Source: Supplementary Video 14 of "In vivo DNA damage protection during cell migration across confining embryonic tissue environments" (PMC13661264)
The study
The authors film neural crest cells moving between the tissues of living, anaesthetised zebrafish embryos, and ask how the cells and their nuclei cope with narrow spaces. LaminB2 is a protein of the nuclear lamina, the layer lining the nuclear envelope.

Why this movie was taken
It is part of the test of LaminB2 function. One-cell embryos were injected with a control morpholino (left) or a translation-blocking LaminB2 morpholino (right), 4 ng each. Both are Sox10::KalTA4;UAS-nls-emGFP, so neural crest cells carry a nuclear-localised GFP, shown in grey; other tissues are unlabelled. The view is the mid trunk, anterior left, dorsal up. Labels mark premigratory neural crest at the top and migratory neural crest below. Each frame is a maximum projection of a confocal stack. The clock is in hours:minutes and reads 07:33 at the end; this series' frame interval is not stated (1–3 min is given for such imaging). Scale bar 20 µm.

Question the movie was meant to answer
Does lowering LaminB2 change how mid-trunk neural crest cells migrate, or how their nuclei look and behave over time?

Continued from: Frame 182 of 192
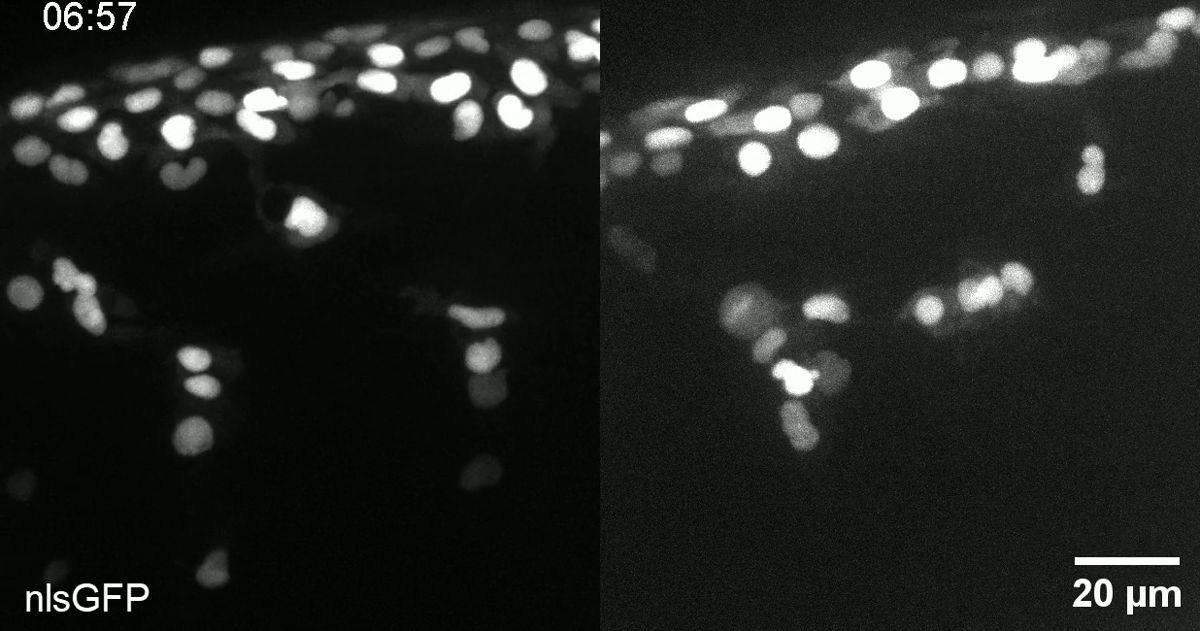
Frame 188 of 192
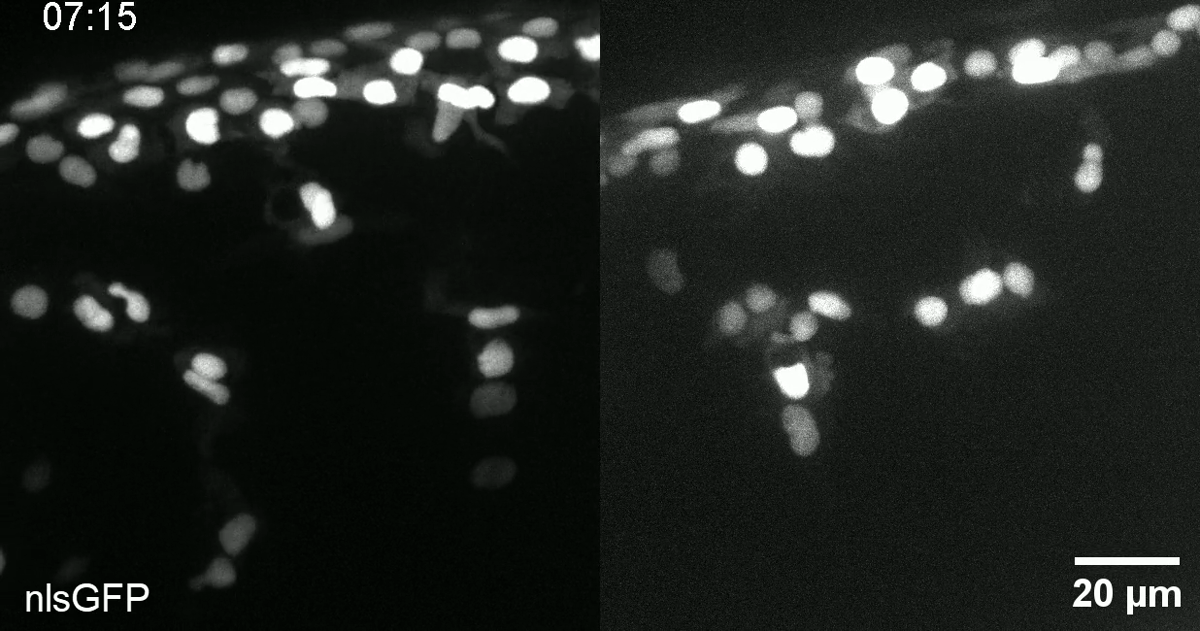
A control crest cell makes a rapid ventral passage and catches the cell ahead of it. Its rounded nucleus pinches into two beads by 07:03, slides through as a narrow wedge by 07:06 and is rounded by 07:12, about 20 µm along. Faint cytoplasm still trails dorsally, again nucleus first, rear later. Anteriorly, another control nucleus arcs past its neighbour and is drawn into a thin hook. In the dorsal row, a dim nucleus stretches into a ventral wedge beside thin processes, probably probing for an exit but not yet leaving.

In the morphant, the cell with the oblique band divides: two dim bodies appear by 07:06 and are discrete nuclei by 07:15, so envelopes have probably re-formed. A small neighbour bends and shifts about 8 µm dorsally and posteriorly, perhaps displaced by the division. The posterior dumbbell's bulk moves into its ventral lobe, yet the nucleus barely advances. Its stall, now over an hour, contrasts with this control passage, but waiting is not peculiar to the morphant: the control cell now being caught had held one level for about three hours before it slipped ventrally at 05:15–05:24.

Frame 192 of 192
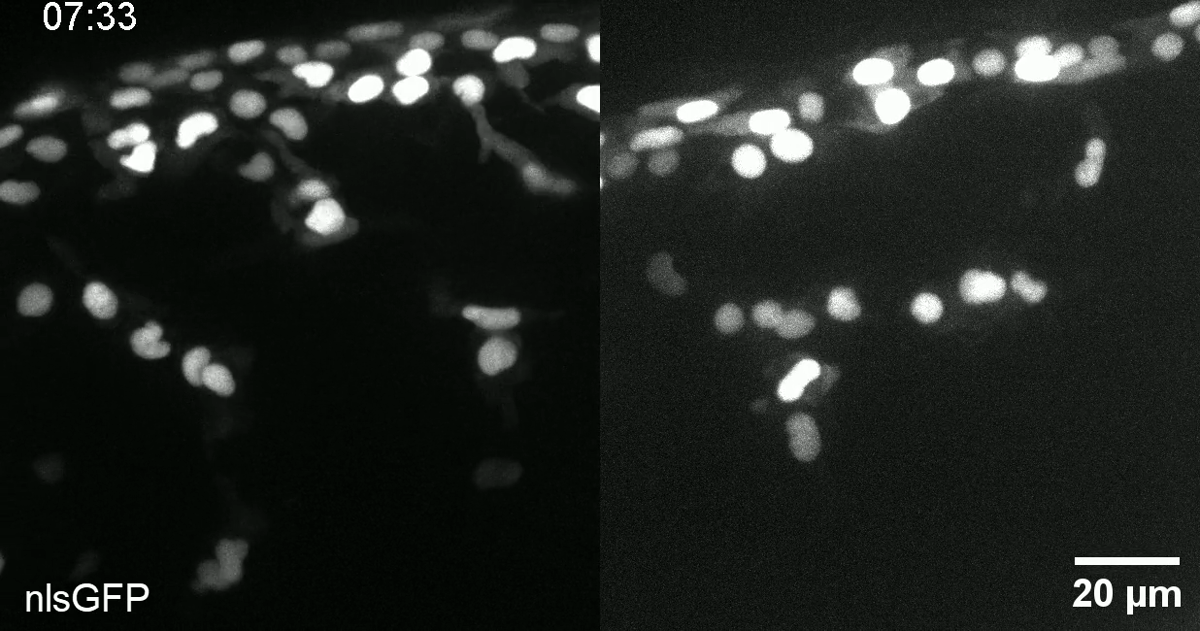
Two control crest cells leave the dorsal row within minutes, while the morphant cells change shape with little advance. By 07:27 a bright control nucleus has come out of the row folded into a V, with a dim body behind it. Six minutes later, at 07:33, no bright nucleus is left there; a branched process ends in a dim swelling. The nucleus may have passed the field edge or left the stack, with the swelling a follower's nucleus, but release of its nlsGFP into its own cell body, as in mitosis or rupture, cannot be excluded. The second control nucleus narrows and drops behind a bright neighbour, then flattens as if blocked, cytoplasm trailing dorsally. Anteriorly, the hooked nucleus slips about 8 µm between neighbours and becomes compact but notched.

In the morphant, the bright anterior nucleus rounds, then stretches into a rod, and the stalled posterior nucleus loses and regains its waist. The deepest control nuclei end about 80 µm below the dorsal row, near the field's lower edge, against about 54 µm in the morphant. That would fit slower progress after LaminB2 reduction, but the control cells also began about 11 µm deeper. One embryo pair cannot establish a cause, and severe, reversible deformation occurs in both.

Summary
Trunk neural crest cells leave the dorsal neural tube and travel ventrally through gaps between unlabelled tissues. The bulky nucleus must deform to follow the leading cytoplasm. From the first frames onward, nuclei in both embryos bent into hooks, dumbbells, rods and beads, then usually became compact again. Long pauses alternated with fast steps: a morphant nucleus beaded and regathered about 17 µm along at 04:09–04:21, and a control nucleus dropped about 20 µm at 07:03–07:12. In several passages cytoplasm lay ahead and behind, so the front probably entered first, then the nucleus, and the rear retracted last. Movement was reversible, with cells backing up and passing neighbours. Some posterior displacement is not migration, because the imaged tissue itself slid posteriorly, more in the control.

Cells also divided inside the path, in control (01:48–02:09) and morphant (for example 03:03–03:27 and 06:57–07:15). They released nlsGFP into the cytoplasm and then rebuilt discrete nuclei. By 07:33 the deepest control nuclei lay about 80 µm below the dorsal row, the morphant's about 54 µm.

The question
The movie answers this partly. Morphant crest cells still left the dorsal row, squeezed, divided and recovered their nuclear shape. Severe deformation occurred in control too (compare morphant frames 22 and 141 with control frame 166), so no nuclear defect specific to the morphant is clear. Lasting rupture was not evident: the reporter releases that could be followed to an outcome were mitotic, and one at the very end of the control could not be followed.

Migration may be slower. The deepest control nucleus reached about 50 µm at 02:06; the morphant's came near that depth only around 04:30, and passed it by 06:00. But the control started about 11 µm deeper (37 against 25 µm), and its leading cell then waited at 50–55 µm for about three hours before moving on at 05:15–05:24. The morphant's pause at a similar depth is therefore not abnormal in itself. One posterior morphant nucleus stayed constricted, moving back and forth with no net advance, from 05:57 to the end. Yet an uninjected crest nucleus in a companion movie (Supplementary Video 7) also stays lobed or tapered for over an hour. With one embryo pair, no shown knockdown efficiency and no matched somite level or stage, slower migration and its cause remain unproven.

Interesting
1. Many morphant cells end lined up about 30 µm below the dorsal row (frame 192), and control cells linger at 35–42 µm. In a companion movie of uninjected mid trunk with labelled extracellular space (Supplementary Video 3), nuclei flatten and wait about two hours at a boundary about 32 µm down, probably where neural tube meets notochord. Most leader cells are known to divide at this boundary [PMC9129880]. The line is thus probably a normal checkpoint; whether LaminB2 loss lengthens the wait is open. Measuring waiting times there in many embryos, with LaminB2 rescue, would test it.

2. Cytoplasm lingers behind transported nuclei, sometimes as a ring around a dark, round body about 4 µm across (frames 141 and 166). Similar bodies sit inside a dividing morphant cell (03:54–04:09) and beside a control nucleus for two hours, so some are probably vacuoles or engulfed material, not obstacles. A leading pull on the nucleus, rather than rear squeezing, could explain the order. I am fairly confident of the order, but not of the force. Membrane, actin and myosin reporters, with local laser cutting of front or rear, could separate the two.

3. Division may pause migration for very different times. Normal trunk crest cells stall before dividing and regain speed afterwards [PMC4893160]. Here the first control daughters left only about 2.7–3 hours after separating, while a morphant daughter threaded its nucleus into a 17 µm dumbbell within about 50 minutes. Newly assembled nuclei are therefore not barred from severe squeezing. Whether a nucleus low in LaminB2 softens sooner after mitosis is a guess from few cells. Tracking many daughters with chromatin and lamina markers would test it.

